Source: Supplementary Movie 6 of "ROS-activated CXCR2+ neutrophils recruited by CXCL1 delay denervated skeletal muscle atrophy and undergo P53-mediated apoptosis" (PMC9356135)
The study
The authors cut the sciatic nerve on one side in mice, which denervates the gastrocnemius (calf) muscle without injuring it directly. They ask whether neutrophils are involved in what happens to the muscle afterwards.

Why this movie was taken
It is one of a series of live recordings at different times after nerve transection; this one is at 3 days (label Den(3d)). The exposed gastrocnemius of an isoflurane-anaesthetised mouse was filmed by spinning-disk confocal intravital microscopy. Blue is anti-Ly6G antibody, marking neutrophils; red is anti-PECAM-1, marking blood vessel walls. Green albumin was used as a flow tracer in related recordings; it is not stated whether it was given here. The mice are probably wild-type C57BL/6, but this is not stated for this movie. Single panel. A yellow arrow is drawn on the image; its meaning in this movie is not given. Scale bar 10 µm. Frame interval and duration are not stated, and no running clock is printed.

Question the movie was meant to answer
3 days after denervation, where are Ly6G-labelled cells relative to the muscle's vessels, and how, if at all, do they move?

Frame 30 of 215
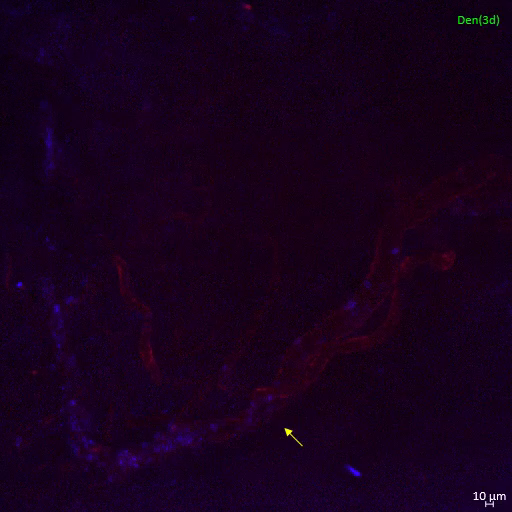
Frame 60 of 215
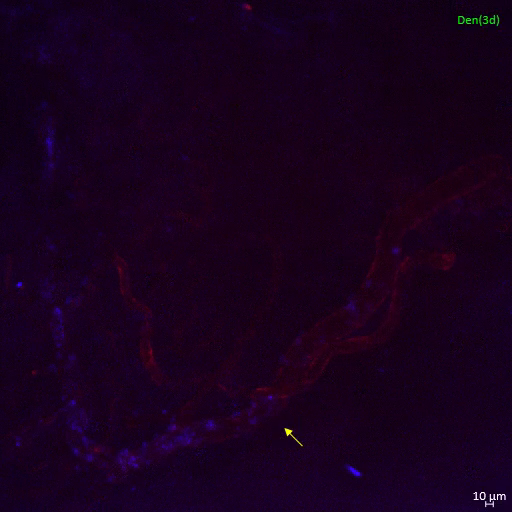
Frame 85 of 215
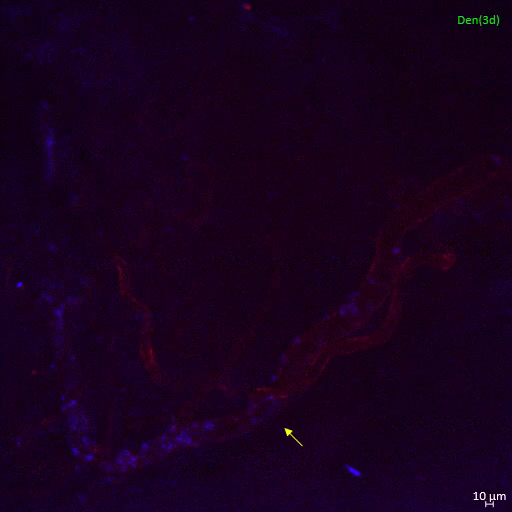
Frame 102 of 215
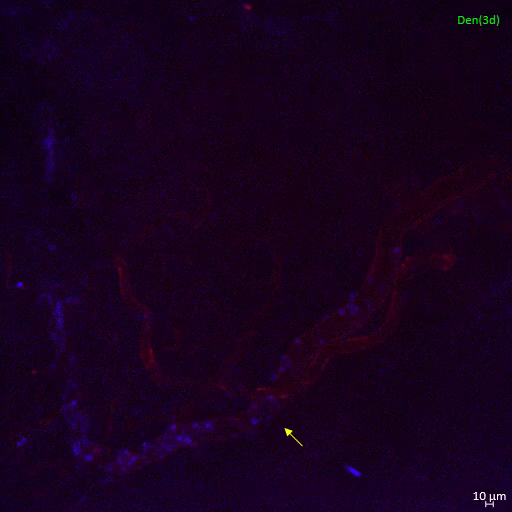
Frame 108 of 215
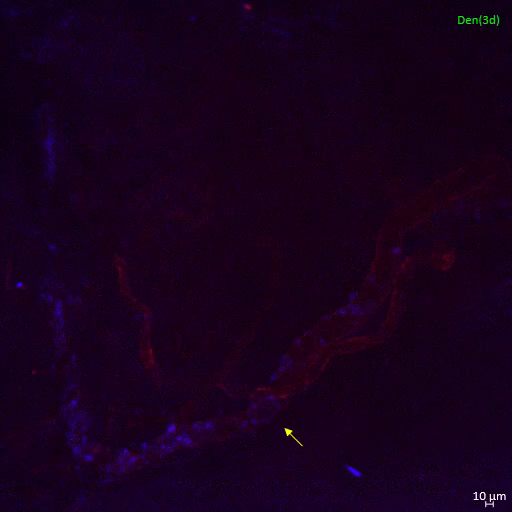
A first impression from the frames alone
The clump grows toward the arrow around one early lodged neutrophil. Seen: a single Ly6G spot lodges apart from the main clump at frame 30 and brightens by about 49-68. A second spot sits beside it by about 92-104, and by 117-133 the gap to the clump has filled, leaving one continuous patch that persists. Inference: a held neutrophil may make its neighbourhood stickier, so the cluster extends by accretion rather than by random arrests along the wall. Neutrophils are known to bind one another through L-selectin and PSGL-1 and to release attractants such as LTB4, but neither is measured here. Fixed adhesive patches of endothelium, spreading of the clump or a local depth change are alternatives. The notes treat these steps separately and do not join them into one sequence.

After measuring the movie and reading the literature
Neutrophil patch lengthens; mutual attraction not shown
In one denervated mouse calf muscle, neutrophils lodged one by one in a vessel until they joined an existing clump, but 20 new arrivals along that vessel landed no closer to their neighbours than chance predicts, in a test that could miss weak attraction.

Three days after the sciatic nerve is cut, a vessel in the calf muscle carries a dense patch of Ly6G-positive cells. The first reader saw it lengthen toward the arrow around one early lodged cell, and suggested that held neutrophils make their neighbourhood stickier.

What could not be tested comes first. There is no z-stack, frame interval, flow direction or adhesion marker, and no blockade. The sequence is one stretch of one vessel, with three or four arrivals.

That sequence is real. The 36 distinct images have no meaningful drift or focus change. A cell appears from frame 30, 25-29 um from its nearest detected neighbour. A second is detected between it and the clump from frame 83, and the lower gap fills from frame 120. The front advances about 19 um with brief dips, while a static object keeps its brightness.

The proposed cause is not supported. Over this vessel I counted 31 arrivals and 13 departures, against none in an equal area off it. Twenty arrivals were separate from residents. Eleven of 20 landed within 10.5 px of one, against 9.9 expected on the vessel and 12.3 on nearby wall. Mean distance was 12.2 px against 13.6 (p=0.21) or 11.8 (p=0.64). Attraction reaching 4 px would almost surely have shown; reaching 12 px, it could be missed.

Some measurements lean the other way. With stricter masks, 10 arrivals gave p=0.077 and six gave p=0.051 against the whole vessel. Compared with nearby wall these became 0.64 and 0.41, but with low power. Pooled with two earlier movies, p is 0.11 globally and 0.69 locally. New cells may thus prefer the same broad region as residents, which a patchy wall explains as readily as attraction. Weak attraction is not excluded.

My reading, at about even odds, is separate arrests on wall that already holds neutrophils. The 3-6 h and 6-12 h movies appear to share one vessel, with similar neutrophil maps (rho 0.68), but blue also follows red there and the cells may simply persist, so this is weak support. In the 6-12 h movie arrivals and departures nearly balance (29 and 25), so growth is not general. Crawling, a depth shift or gradual labelling by topical antibody also remain possible.

The source paper reports accumulation, rolling, crawling and continued trafficking. Its Fig. 3 shows single stills, and Figs 1 and 4 show no clump growth. Elsewhere, neutrophil hotspots in cremaster venules are reported to merge and widen (PMC6456621). What remains new is the setting. Short-interval z-stacks with reporter-labelled neutrophils and a map of adhesion molecules would decide.

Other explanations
1) Accretion around a held neutrophil: about 20%. For: B arrives between A and the clump, the lower gap then fills, and the early-blue and red-only global tests lean this way (p=0.077, 0.051). Against: A itself arrived 25-29 um from any resident, all three nearby-wall tests in this movie gave p=0.41-0.64, and short-range attraction would have been detected in the 20-event test. 3-4 events in one gap cannot separate it from chance. 2) Crawling or spreading of clump cells into the gap: about 15%. For: A shifts 5 px toward the clump, and the paper reports crawling. Against: A and B appear as separate spots, clump brightness does not fall consistently. Cells could not be tracked between images. 3) Depth change or gradual labelling: about 12%. For: one plane, topical anti-Ly6G in Methods. Against: stable focus and no drift, A nearly doubles local blue in one image step. Not excluded. 4) Noise, gain or compression: under 3%; static object unchanged, 0 off-vessel arrivals.

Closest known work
Nearest: PMC6456621 (passages opened). In stimulated cremaster venules, 1-2 neutrophil entry hotspots per 100 um merge and widen until the vessel is almost covered with adhering and extravasating cells. Same: patches on a vessel that widen and join. Differs: strong local stimulus, extravasation scored, no denervation. PMC5437312 (passages opened): wild-type neutrophils mostly roll singly after trauma; L-selectin-dependent clusters are small, reversible and rolling. PMC8089477 (passages opened): lung intravascular clusters enlarge as circulating cells stop, after E. coli. PMC9356135 (source, opened): accumulation only. PMC10503216 (hotspots, search opening only). Left as new: only the setting, one vessel in muscle 3 days after nerve cut.

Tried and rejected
The first proximity test gave p<0.001 for arrivals near residents. Rejected: it counted brightening residents as arrivals and used a mask wider than the vessel. Masks in a check gave opposite leanings (p from 0.07 to 0.995), so the test was repeated in a check with three masks and power for each. Own-time against earlier distance: p=0.15, n=18; most changes are small, but one arrival each was 13.7 and 14.7 px nearer to a resident than before, which fits attraction or a cell detected twice. Knox: no robust clustering. M3 (n=9 tested, p=0.14) and M4 (n=14, p=0.18) are underpowered at 8 px or more (0.61, 0.67). Departures in M4 nearly equal arrivals (25 against 29), so net gain is not general. A check ended in a script error, repaired in a check.

